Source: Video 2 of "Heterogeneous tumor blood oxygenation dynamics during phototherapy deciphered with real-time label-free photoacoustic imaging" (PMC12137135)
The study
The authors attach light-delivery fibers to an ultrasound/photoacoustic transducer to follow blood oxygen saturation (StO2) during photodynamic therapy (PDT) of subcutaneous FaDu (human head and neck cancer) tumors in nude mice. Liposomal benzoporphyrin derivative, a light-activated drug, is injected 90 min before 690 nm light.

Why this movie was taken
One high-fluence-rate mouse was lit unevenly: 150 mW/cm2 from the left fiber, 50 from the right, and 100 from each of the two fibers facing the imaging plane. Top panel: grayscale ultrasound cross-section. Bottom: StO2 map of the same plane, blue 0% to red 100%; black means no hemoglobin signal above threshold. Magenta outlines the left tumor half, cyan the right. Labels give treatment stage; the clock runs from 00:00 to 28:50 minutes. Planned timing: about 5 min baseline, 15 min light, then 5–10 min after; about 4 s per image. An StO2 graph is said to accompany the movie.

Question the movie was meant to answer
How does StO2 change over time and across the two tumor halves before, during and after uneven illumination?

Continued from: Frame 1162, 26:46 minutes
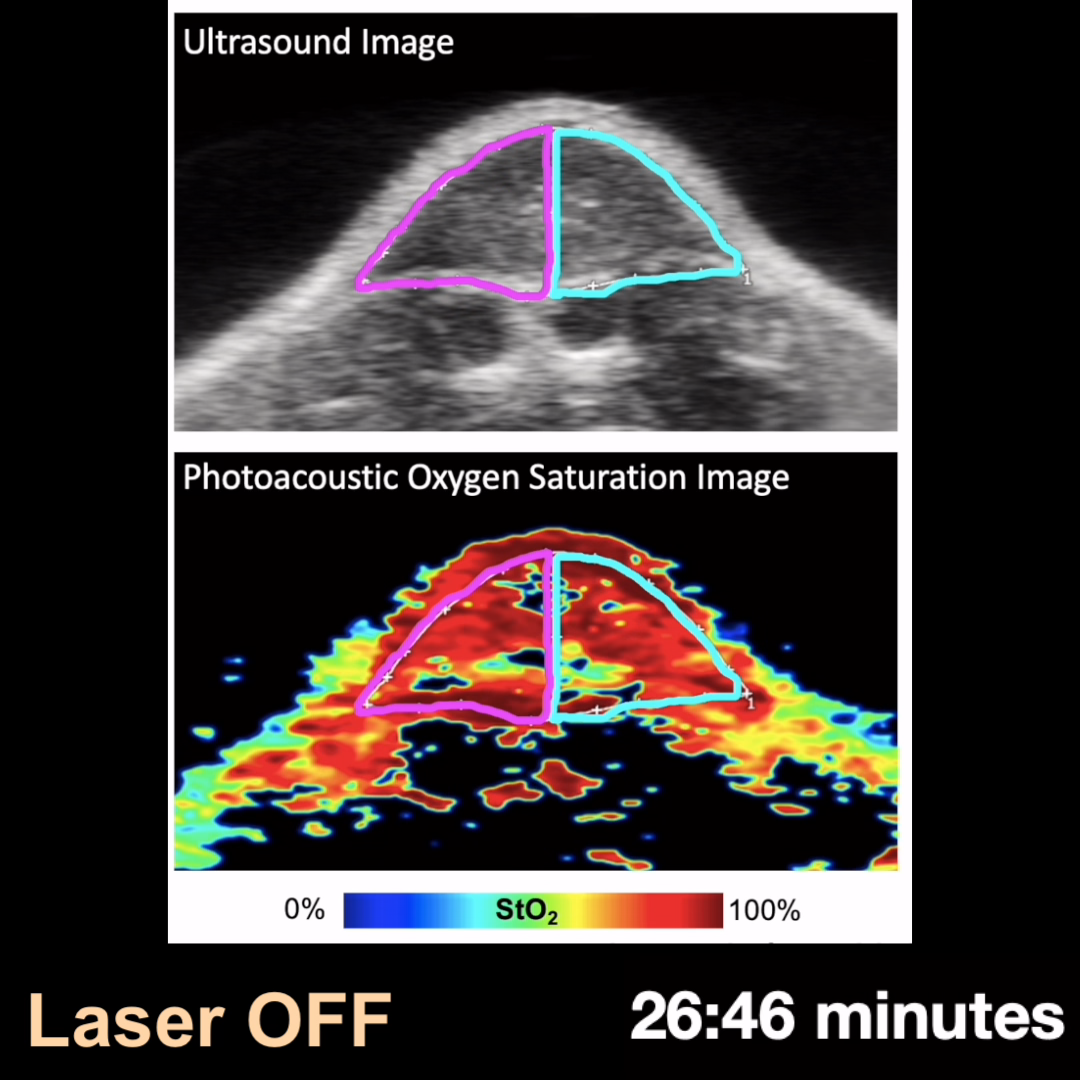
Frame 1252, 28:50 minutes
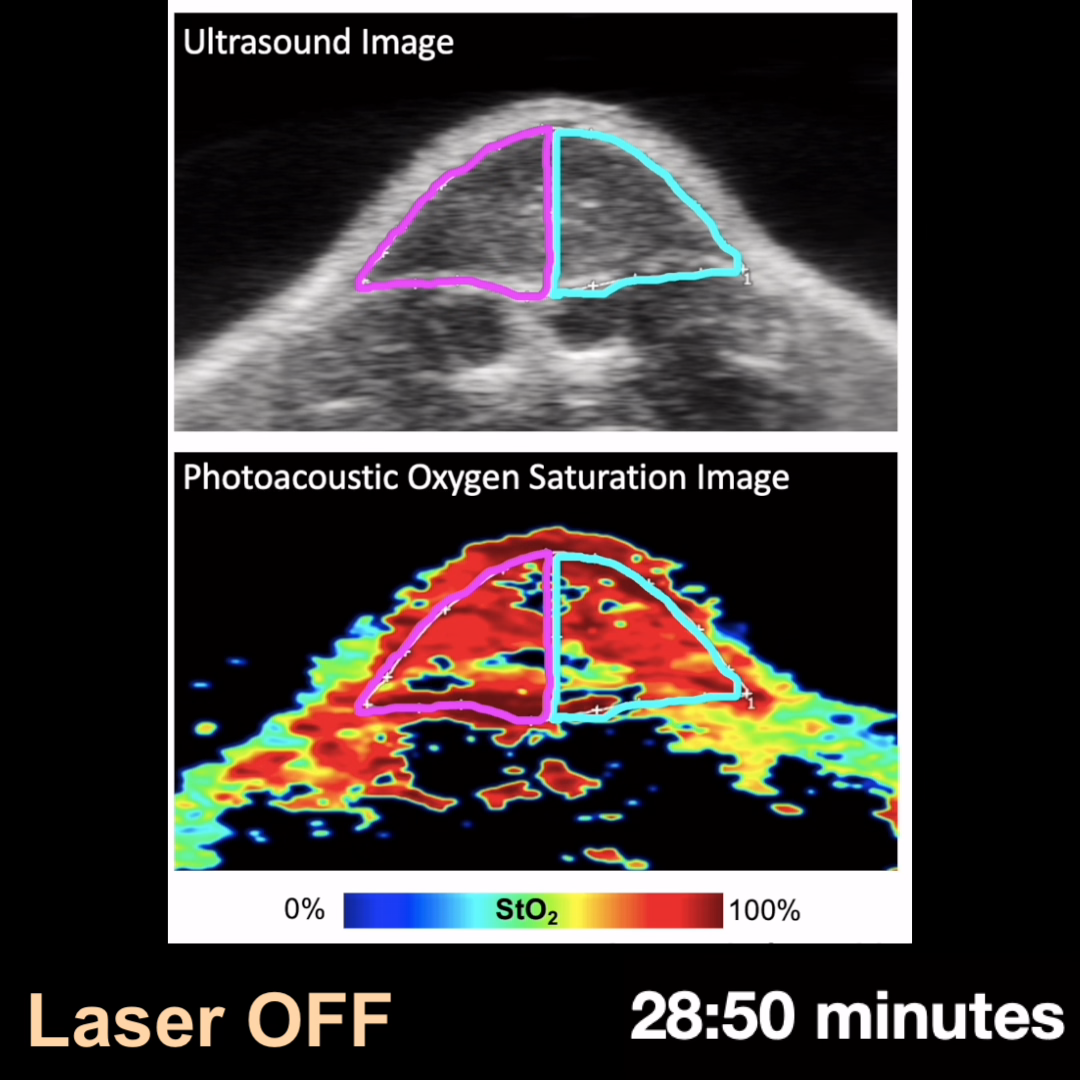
The tumor's blood stays highly saturated through the last two minutes, about nine minutes after the light went off, so no acute vascular collapse is evident. The right half slips about two points and the left hardly changes. The lower midline band edges up a little more, but the left lower pocket stops shrinking and even lengthens slightly, which weakens my suggestion that better red-cell filling was driving its recovery.

The right flank loses about eight points, nearly all between 27:00 and 28:00, and then holds; the left outer skin slips too. Photodynamic consumption cannot cause this in the dark; reduced skin flow under anesthesia or weak edge signal could, and the small slip in the right half may share the cause.

Across the movie, the half nearest the strongest fiber fell from about 94% to 42% and returned to about 86%, mostly during light. The right half fell from about 91% to 80%, mainly because the low zone spilled across the midline, and ended near 84%. Neither fully regained its pre-light level. That fits fluence-rate-dependent oxygen use that fades as the drug bleaches, although changes in flow remain unmeasured and later injury or cell death cannot be excluded.

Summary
The FaDu tumor's StO2 reflects oxygen delivered by host-derived vessels against oxygen removed by respiration and, under light, by benzoporphyrin photochemistry. Values here are approximate readings from the color scale. Before light, saturation rose to about 92% in both halves. The body rose beneath the transducer from about 01:27 and sank back until about 04:20, carrying a standing intermediate band across the lower midline with it. Laser-on was labelled by 04:58; the left half, nearest the strongest fiber, stepped down at 05:15 and fell gradually from about 05:45, from 94% to a floor near 42% at 09:40–10:40. It recovered with the light still on: 51% at 12:06, 70% at 15:46, 80% at 19:26, and 86% by 23:06. The right half fell from 91% to 80%, with its inner upper part reaching 55%, and ended near 84%. Light-off was labelled by 19:55. Photodynamic consumption that fades as drug bleaches probably explains the fall and recovery, but flow, drug and respiration were not measured. Persistent hemoglobin signal and recovery argue against widespread acute vessel shutdown, not against later injury. Recovery is not inevitable: in the paper's other movie, a tumor fell below 30% within a few minutes of light and stayed low after it ended.

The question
Before light, both halves were mostly high apart from the lower midline band, lowest on the right (00:00–04:55). During light, the left half desaturated deeply from its outer edge inward, then largely reoxygenated before light-off; the right half stayed mostly high except beside the midline. After light, both remained high but slightly below their pre-light levels. The movie answers the descriptive question clearly: 04:33, 08:26, 12:06, 19:26 and 28:50 show the sequence. It only partly answers why. One mouse, without switched fibers or a drug-free control, cannot separate fluence rate from regional differences in perfusion or drug uptake. No graph is visible in this movie, so the half-tumor averages come from the displayed colors, leave out signal-free pixels and are not the authors' values.

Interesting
1. The low zone crosses the midline into the inner upper right half and ends abruptly there (09:40–12:06), although the facing fibers probably light both halves. Vessels may buffer consumption until it exceeds delivery, giving a threshold. Confidence: moderate for the pattern, low for the mechanism. Test: swap the side fibers, step fluence rate and map flow.

2. The fall and recovery travel: the outer left bottoms out near 09:40, the inner left by about 10:14 and the inner right near 10:20, while the left base, spared at first, reaches its low of about 75% only near 13:40. Weaker light deeper or farther from the fiber may slow both oxygen use and bleaching; larger host vessels may protect the base. Confidence: high for the order, low for the cause. Test: light dosimetry, drug fluorescence imaging, Doppler or contrast ultrasound.

3. The lower midline band, lowest before light, stays low longest and recovers mainly in the dark (left about 47% at light-off, 70% by 26:46). Residual photochemistry or poor supply could hold it down, but weak signal could bias StO2. Confidence: moderate for the timing, low for the cause. Test: oxygen probes, perfusion dyes and hypoxia staining, with interrupted light and light-only controls.

